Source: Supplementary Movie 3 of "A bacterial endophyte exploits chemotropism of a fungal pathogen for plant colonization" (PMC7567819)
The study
The authors work with Rahnella aquatilis strain Ra36, a flagellated, rod-like bacterium that lives inside plant roots, and Fusarium oxysporum f. sp. lycopersici (Fol), a filamentous fungus that causes tomato wilt. They test how the two organisms affect each other and the tomato plant.

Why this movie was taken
It gives a close view of living Ra36 cells together with a Fol hypha. According to the methods, the two were spotted 30 mm apart on minimal medium plates and hyphae were observed 48 h after the colonies had merged. No plant is mentioned for this assay. Single bright-field panel, 40X objective, greyscale, with no fluorescent marker shown. The long filament is the Fol hypha; the paper describes a film of liquid surrounding hyphae. The printed clock (hours:min:sec) runs from 0 to 12.936 s over 305 frames, about 0.04 s apart. Scale bar 20 µm.

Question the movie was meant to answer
Where are the bacterial cells relative to the hypha, and what, if anything, do they do over these seconds?

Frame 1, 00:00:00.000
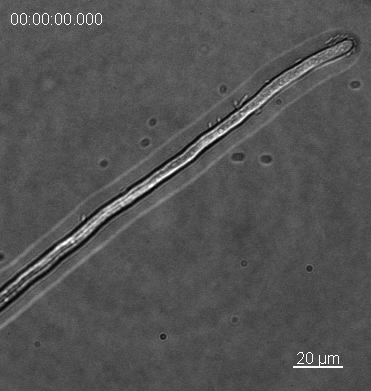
A single Fol hypha, 5-6 µm wide, crosses the agar surface and ends in a rounded apex. Hyphae extend at the apex, where vesicles deliver new wall and membrane, while the older tube behind supplies cytoplasm; the granular texture near the tip and the streaked contents farther back fit a cytoplasm-filled cell, though one frame cannot show whether it is growing. Faint lines run parallel to both flanks, 5-6 µm beyond the wall, and converge around the apex. They are most likely the edges of the liquid film the paper describes, held against the wall by capillarity. On a moist but solid surface, such a film could give a flagellated bacterium enough water to swim in.

Small rods, mostly a couple of micrometres long, presumably Ra36, lie inside this boundary. Most crowd along one side of the apex and around its front, with a couple on its other side; a few others sit against the same flank farther back, some projecting from the wall as if held by one end. I see no clear rods on the agar outside; the blurred round spots there do not have their form. The bacteria therefore start out confined to the hyphal surroundings. Whether they are attached, drifting or swimming, and whether the tip cluster reflects attraction or simply trapping where the film ends, needs the coming seconds.

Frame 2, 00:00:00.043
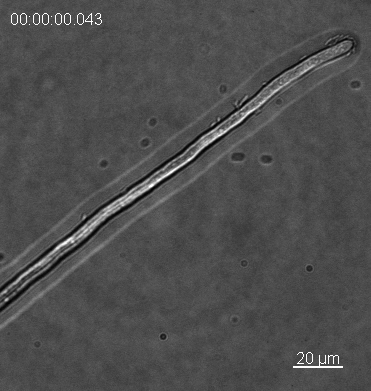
Some Ra36 cells are probably already swimming along the Fol wall. Between the two frames, a rod near the tip appears to shift about 1.5-2 µm toward the apex, while another, a little farther back on the same flank, shifts a similar distance away from it. If these are the same cells, they are moving at roughly 35-45 µm/s, within the range of flagellated bacteria. Diffusion would move a rod this size only a few tenths of a micrometre in 43 ms, and a single current in the film should not carry neighbours in opposite directions. One frame step cannot make those identities certain.

Other rods, including the pair projecting from mid-flank, mostly keep their places with slight changes in angle, as expected of cells held at the wall or only loosely caught there. The apical cluster also stays put. The hypha and film edge do not change; tip growth would be far too slow to see here. The round spots in the agar stay still, so the whole field has not shifted.

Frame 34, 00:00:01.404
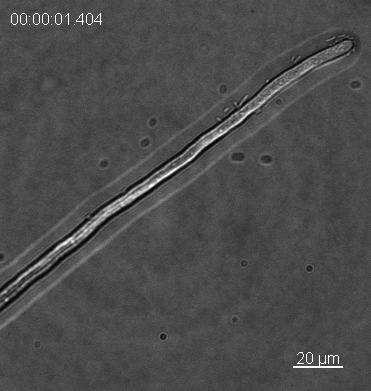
Ra36 cells already shuttle between the mid-flank group and the hyphal tip, while others stay held at the Fol wall. The rod that began moving tipward enters the apical cluster by about 0.25 s at 55 µm/s, and the one heading away reaches mid-flank by 0.35 s at about 29 µm/s. A rod then leaves mid-flank for the tip at 27 µm/s, and near 1.15 s another leaves the cluster at about 39 µm/s. They meet as the two free rods lying off the wall behind the apex at 1.404 s. The tip is therefore losing cells as well as gaining them. A further rod works tipward from mid-flank more hesitantly, and one from just behind that group moves up beside it. Each can be followed frame by frame, except inside the groups.

The projecting mid-flank pair has kept its place for over a second, only changing angle. That strengthens the case for holding at the wall, through adhesion or pinning by surface tension. Farther back, a lone rod swings by only 1.5-2 µm along the wall and changes appearance, probably tilting about a held point.

I see none beyond the film edge. The film thus appears to bound their movement; attraction to the tip is still untested.

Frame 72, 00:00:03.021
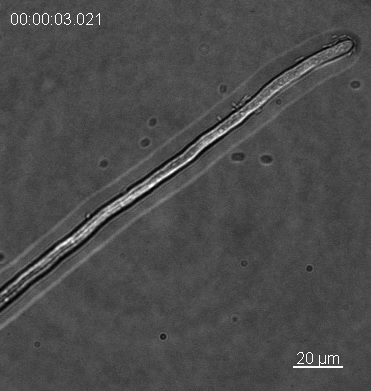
Ra36 cells both leave and join the apical cluster within these 1.6 s, so the cluster is a changing population. The two rods that met behind the apex both travel rearward at about 40 µm/s and reach mid-flank by 2.25 s. One had been heading for the tip, so it has probably turned back at the encounter. Another rod swims tipward past them at about 30 µm/s and joins the cluster by 2.4 s. Near 1.95 s a cell about 4.4 µm long, roughly twice the length of many neighbours, leaves the cluster, runs rearward along the wall at about 47 µm/s and stops in the mid-flank group by 2.8 s. Such length suggests a cell close to division, though two cells end to end are possible. As it arrives, a different rod leaves the group and swims tipward at about 53 µm/s, lying flat along the flank at 3.021 s.

The rod beside the mid-flank group tucks in behind the projecting cells, which remain and change angle. The lone rear rod keeps its contact point but alternates between a compact bright spot and a more elongated form. It is probably pivoting on a held end, driven by its flagella or simply jostled. No rod appears beyond the film edge.

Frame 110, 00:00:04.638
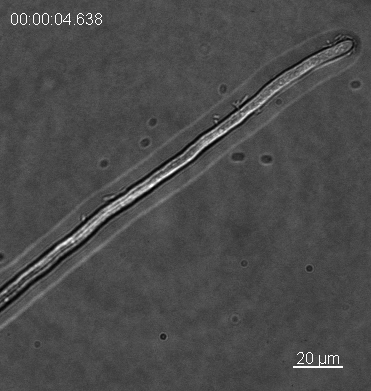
One elongated Ra36 cell makes a sustained run along the Fol wall, clear evidence of swimming in the film. It sets off from the mid-flank group at about 3.3 s, passes a held rod just behind it and moves steadily away from the apex, reaching the region near the rear rod by 4.638 s. It covers about 47 µm in the last 1.06 s, around 45 µm/s, with its long axis roughly along its path. It is followed in successive frames and matches, in its 4.4 µm length, the cell that came from the tip and paused at mid-flank, so one cell has probably run, stopped and run again.

The run follows the hypha's curve between wall and film edge, so the hypha probably acts as a track. It leads away from the tip, which argues against all cells being drawn there. Others go the opposite way: the fast tipward rod joins the apical cluster by about 3.35 s, and from 4.1 s another leaves mid-flank for the tip at a steady 25 µm/s. A third drops back from the group at about 4.2 s and lingers beside the held rod behind it. The rear rod still pivots on its contact point, and the projecting mid-flank rods stay.

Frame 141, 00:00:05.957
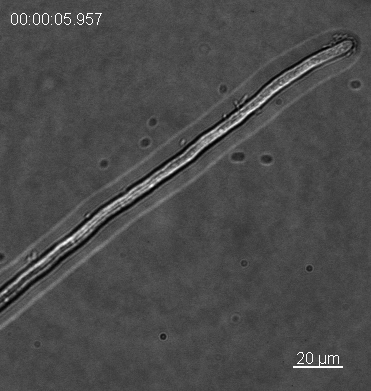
Ra36 cells travel the Fol hypha in both directions, so the film acts as a two-way route. The long swimmer from the last interval draws level with the rear rod near 4.85 s, passes it without obvious slowing at about 50 µm/s and reaches the rear edge of view by about 5.6 s. The rear rod stays behind, still pivoting near the same contact point, so neither cell seems to block or carry off the other.

At that edge two shorter rods come in, meet the outgoing swimmer near 5.6 s and advance tipward at about 36 µm/s, side by side at 5.957 s. The first was already in view while the long cell was still approaching, so these are most likely newcomers and not that cell reversed. Opposing travel along the same flank argues against bulk flow as the sole cause.

Towards the tip, the rod that left mid-flank at 25 µm/s swims without a pause into the apical cluster, arriving near 5.75 s. The rod that had lingered beside the held mid-flank cell goes the other way, more slowly and unevenly, at about 12-15 µm/s. The projecting pair remains and the apical cluster has gained at least one cell. No rod appears outside the film.

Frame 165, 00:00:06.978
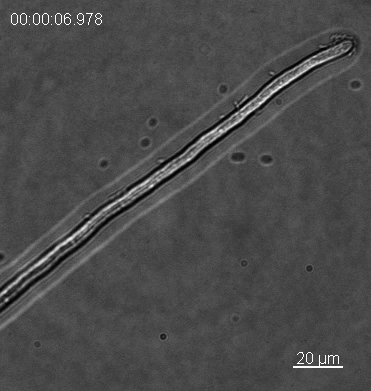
Two Ra36 cells swim toward the tip together. The side-by-side pair near the rear edge of view stays within a few micrometres of one another while advancing along the flank, covering about 40 µm in 1.02 s, roughly 40 µm/s. Such coordination could come from hydrodynamic coupling in the narrow film or from cells loosely stuck together. A dividing cell is less likely, since rods normally divide end to end.

The pair passes the rear rod's contact point near 6.7 s, and that rod is still there afterwards, so its hold withstands traffic from both directions. By 6.978 s the pair lies flatter against the wall and is harder to resolve.

The slow cell ahead keeps heading rearward, about 12 µm/s, toward the oncoming pair. Opposite motion at the same time on one flank makes a single current an even poorer explanation. From about 6.1 s another rod leaves the mid-flank group and swims tipward at about 17 µm/s, by 6.978 s lying off the wall roughly halfway from that group to the tip cluster. Cells thus leave this stopping point as well as arrive. The mid-flank pair stays, the apical cluster reshuffles, and no rod is visible outside the film.

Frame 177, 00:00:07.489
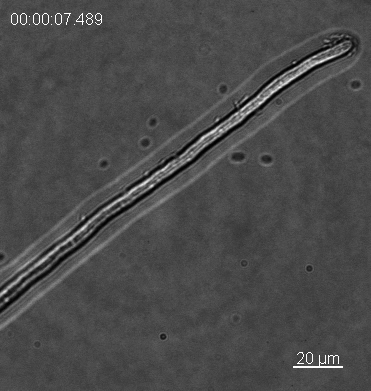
Ra36 cells swimming in opposite directions pass each other along the Fol wall without either being halted. The tipward pair, hard to separate from the wall at 6.978 s, continues to about 25 µm nearer the apex by 7.489 s, around 50 µm/s, its leader drawing some 5-6 µm ahead. The slow cell heads rearward at about 15 µm/s and meets them between 7.3 and 7.4 s. It lies farther out in the film while the pair slips past closer to the wall, then emerges behind them. The film thus seems roomy enough for two-way traffic, and a single current cannot explain it.

The rod that left mid-flank advances about 10 µm further toward the tip, around 17-20 µm/s and fairly steadily. It may join the apical cells, but one such approach cannot show chemotaxis.

The rear rod tips over to lie about 2 µm farther back at 7.4 s. It has swung between these same two positions repeatedly since the start, so this is pivoting about one hold and not a slip. The mid-flank pair stays, the apical cluster only reshuffles up to about 7.4 s, when one of its rods starts to move off rearward, and no rod leaves the film.

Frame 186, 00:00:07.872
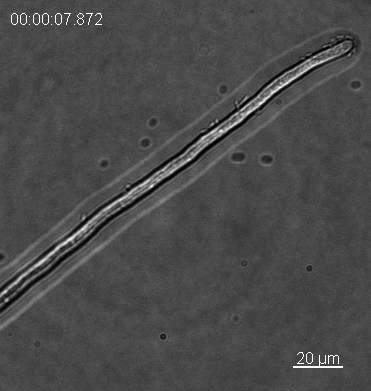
The paired Ra36 swimmers keep their tipward run and reach the mid-flank group at about 50 µm/s, having covered nearly 20 µm since 7.489 s. By 7.872 s the leader lies immediately behind a rod that has held its place on the wall there, with its partner a few micrometres farther back. The cells are now so close together that I cannot say whether the pair has stopped or is about to pass.

The slow swimmer, its crossing complete, moves another 9 µm rearward, averaging about 25 µm/s, up from 11-15 µm/s before. Its progress is uneven, and it barely advances in the last frame step. It may be touching the wall intermittently or turning, though one cell cannot distinguish these.

The rear rod keeps its hold, pivoted to one side. Behind the apex, a rod leaves the cluster at about 38 µm/s and by 7.75 s runs into the rod approaching from mid-flank. Both then stay within about 3 µm of each other at the wall, 15-20 µm short of the tip. The approaching cell therefore stalls at an encounter with one coming out, so crowding can stop traffic ahead of the tip as well as in it. No rod appears outside the film.

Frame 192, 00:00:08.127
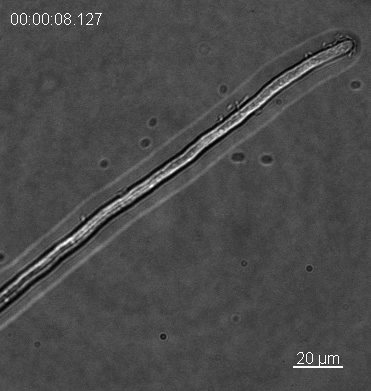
The paired Ra36 swimmers pass a held cell on the Fol flank without being stopped, though they separate further as they do. By 8.127 s the leader is about 10 µm farther tipward, around 40 µm/s, and swings roughly 3 µm off the wall to go round the held rod. It now lies directly behind the projecting mid-flank cells. Its partner, advancing at a similar pace along the wall, has just reached and overlapped the held rod, which keeps its place. Outlines merge between about 7.9 and 8.0 s, so the order there is inferred from speed and direction. Contact or steric crowding probably deflects the leader into the open film. The projecting pair stays, and neither swimmer has passed it yet.

The rearward cell drops back to roughly 10-15 µm/s and looks flatter against the wall, which fits intermittent wall contact. The rear rod holds. Behind the apex, the incoming rod and the one that met it stay side by side, creeping only 1-2 µm tipward together. Another rod at the cluster's rear edge spreads slightly along the wall, all still within the film.

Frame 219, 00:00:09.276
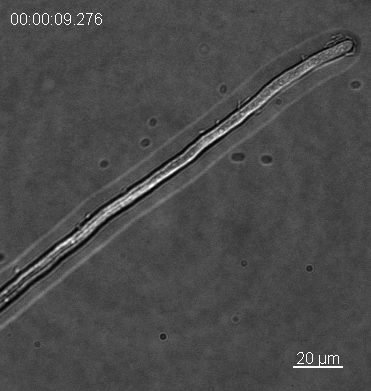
The two Ra36 cells that arrived as a pair now part company at the mid-flank group, one going on to the tip and one turning back. They jostle with the projecting cells from 8.2 to 8.4 s. One rod then swims round the film-facing side and on tipward at about 39 µm/s, closing on the apical cluster at 9.276 s. The other comes out rearward, slows and stops about 19 µm behind the group. The group is thus a place where runs are interrupted and directions reset; which of the pair took which course is uncertain.

The rearward swimmer covers about 17 µm between 8.127 and 8.893 s, averaging just over 20 µm/s but still unevenly, and reaches the rear rod. It lies beside it on the film side, lingers until about 9.1 s and moves on, being 5-6 µm past at 9.276 s. The rear rod stays within its usual pivoting range, so the encounter does not dislodge it.

Behind the apex, the two rods that had met merge with the cluster by 8.9 s, and a rod leaves it almost at once, heading rearward at about 15-25 µm/s to meet the tipward swimmer. A new rod appears near the rear edge of view, still inside the film.

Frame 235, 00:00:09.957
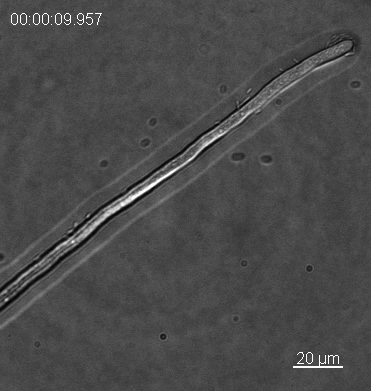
Ra36 cells move away from the hyphal tip as others reach it, so crowding there need not be permanent. The swimmer that passed mid-flank crosses an outgoing rod near 9.25 s and arrives at the cluster by about 9.5 s. The outgoing rod continues about 10 µm rearward, averaging 15 µm/s. From about 9.5 s a second rod comes out behind it at roughly 25 µm/s; it may be the new arrival turned round or a cell it displaced. Both stay within the film. This fits cells exploring and turning back more than one-way attraction, though it does not exclude chemotaxis.

At the rear, the held rod keeps its place while the slow swimmer moves on from it at about 20 µm/s. Newcomers enter one after another from the rear edge, the first at about 43 µm/s and two more, from 9.4 and 9.7 s, at nearly 70 µm/s. The slow swimmer meets the first near 9.72 s and goes no farther; every rod there then heads tipward, so it has almost certainly reversed.

At mid-flank, the cell that had turned back reverses again from about 9.4 s. It swims tipward at 42 µm/s and clears the projecting pair near 9.83 s, lying free beyond it at 9.957 s.

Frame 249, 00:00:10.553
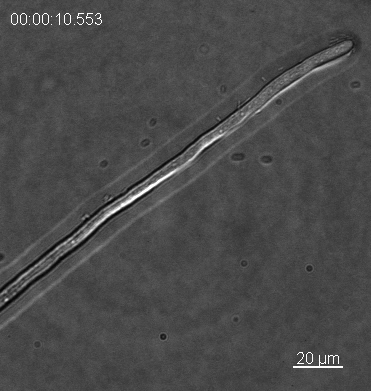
Ra36 cells can pass a held neighbour without tearing it from the Fol wall, as three newcomers now do in turn. The first draws level with the rear rod by about 10.13 s and passes around its film-facing side; the second follows closely and the third, coming from behind at nearly 70 µm/s, is past by about 10.5 s. All three are bunched about 10 µm beyond it at 10.553 s. The first averages only 25-30 µm/s here, below the 40-70 µm/s of undisturbed swimmers, probably because of crowding. The slow cell that reversed trails them at about 17 µm/s and by about 10.5 s lies against the held rod, forming a two-part spot.

Behind the apex, the first rod to leave the tip is farther rearward, still at about 12-15 µm/s. The second has stopped retreating: it turned near 10.0 s and is now a few micrometres tipward again. The free swimmer from mid-flank slows as it meets the first of them near 10.4 s and then appears on its far side, toward the tip, so they have passed or, less likely, rebounded. Reversals on both sides of such meetings suggest wandering and not a directed march. The projecting pair and the apical cluster remain, all within the film.

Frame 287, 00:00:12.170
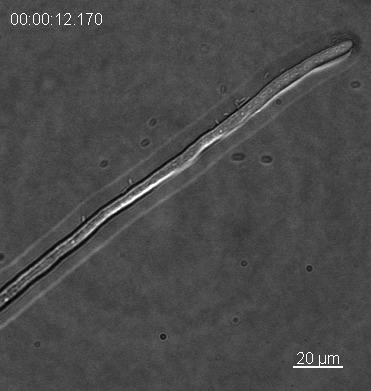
Ra36 cells leave the rear flank of the hypha toward the tip at three different paces, which points to each cell's own propulsion and not a shared current. Of the bunched newcomers, a close pair sets off first, averaging roughly 60 µm/s, and reaches the mid-flank group by about 11.55 s. The third pauses, then covers about 57 µm between 10.808 and 12.170 s at a steady 42-43 µm/s. The slow cell leaves the held rod at about 10.9 s and progresses at only 15 µm/s, turning its axis as it goes and mostly several micrometres off the wall. Frequent reorientation probably slows it more than wall contact does. The rear rod stays held, changing angle.

Mid-flank now exchanges cells with both ends. Two rods coming back from the tip side lie beside the projecting pair by 11.361 s, and a third, which had gone back to the cluster's edge at about 11.05 s and turned again, arrives near 12.2 s. From 11.9 s two rods leave for the tip, while one starts rearward at about 50 µm/s and crosses the steady swimmer near 12.1 s. Crowding and reversal at held cells could explain this without chemotaxis. Apical rods are harder to resolve as focus drifts, so I cannot say whether that cluster shrank. None appears outside the film.

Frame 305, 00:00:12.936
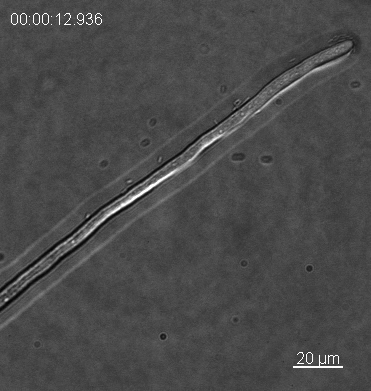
Ra36 cells still cross in opposite directions at different speeds along the Fol wall. The slow cell advances unevenly tipward, about 15 µm in 0.77 s, roughly 20 µm/s. The rod that set out rearward from the mid-flank group continues at about 50 µm/s, meets it near 12.7 s and slows to around 35-45 µm/s beyond. They lie side by side at the meeting; continuity of direction favours passing, but both could have turned back at contact.

Of the two rods that left mid-flank for the tip, one, at up to 60 µm/s, reaches the apical cluster by about 12.55 s. The other gets to within about 10 µm of it, turns near 12.7 s and heads rearward. Approaching the tip therefore does not commit a cell to staying there. The steady swimmer stops at mid-flank by about 12.3 s, the rear rod pivots over only about 2 µm, and the apical rods, now clearer, show that the cluster persists. I see no rod outside the film.

The hypha and its film therefore serve as a two-way swimming track with stopping points, resembling the liquid layers in which Serratia swims along Mucor hyphae (PMC5780524). Thirteen seconds cannot establish chemotaxis, lasting attachment or any effect on Fol growth.

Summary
The Fol hypha carries a narrow liquid film, reaching 5-6 µm beyond its wall, and Ra36 cells use that film as water to swim in on a solid surface. At 0 s rods already lie inside the film, clustered around the apex and scattered along the flank. They soon exchange between the tip and a group held at mid-flank: over the movie at least seven rods swim into the apical cluster and at least five leave it, yet it persists to 12.936 s. One elongated cell, probably the same throughout, leaves the tip near 1.95 s, pauses at mid-flank and from 3.3 to about 5.6 s runs out of view at 45-50 µm/s. A pair then swims tipward at 40-50 µm/s (5.957-7.872 s), passing a slower cell heading the other way near 7.35 s. It splits at mid-flank; one rod goes on to the tip by 9.5 s, the other turns back. Three newcomers follow from 9 s. Opposite travel on one flank, at 12 to 70 µm/s, fits flagellar propulsion and not a single current. Other rods stay held at the wall, pivoting; the rear one keeps its place for all 13 s despite several passing swimmers. The hypha shows no visible growth, as expected in 13 s.

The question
Ra36 cells lie close to the hypha, between its wall and the film edge; I saw none in the agar outside. There they swim both ways along the hypha, pass one another, reverse, pause, or stay held at the wall, and they gather most densely around the tip. The movie answers this clearly for location and motility. The 0 s frame shows the confinement; 1.404 s shows cells from mid-flank and from the tip meeting; 4.638 s catches the rearward swimmer, 7.489 s shows two-way traffic, and 12.936 s shows swimmers alongside held cells. Most runs can be followed frame by frame; identities are inferred where cells crowd. Why the cells are there is not answered: attraction, lasting adhesion, net travel over the colony and effects on Fol would need longer movies and controls.

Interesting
All the swimmers I could follow use one flank of the hypha, with only a few near-stationary rods on the other side, mainly at the apex. This is not a rule: in the study's companion fluorescence movie, tagged Ra36 cells line both flanks of another hypha. The film here may be deeper or better in focus on one side. I am sure of the visible bias, unsure of its cause. Confocal stacks of fluorescent Ra36 with dyed film would test it.

Held rods project from the wall and pivot, suggesting attachment by one end, perhaps through flagella or a polar adhesin. Capillary pinning is an alternative. I am confident that they pivot, and that passing swimmers did not dislodge the rear one, but not how they are held. Compare flagellar and adhesin mutants, and rods beside inert glass fibres.

The apical cluster persists while cells come and go within seconds, so it is a changing population. Swimmers turned round both at the tip and where they met other cells. Chemotaxis to tip exudates could bias this, or swimmers may simply linger where the film ends. My confidence in turnover is high, in its cause low. The companion movie also shows the brightest signal at the tip, so the accumulation is not unique to this hypha. Track labelled cells for minutes, comparing wild type, a swimming but non-chemotactic mutant, and dead hyphae.

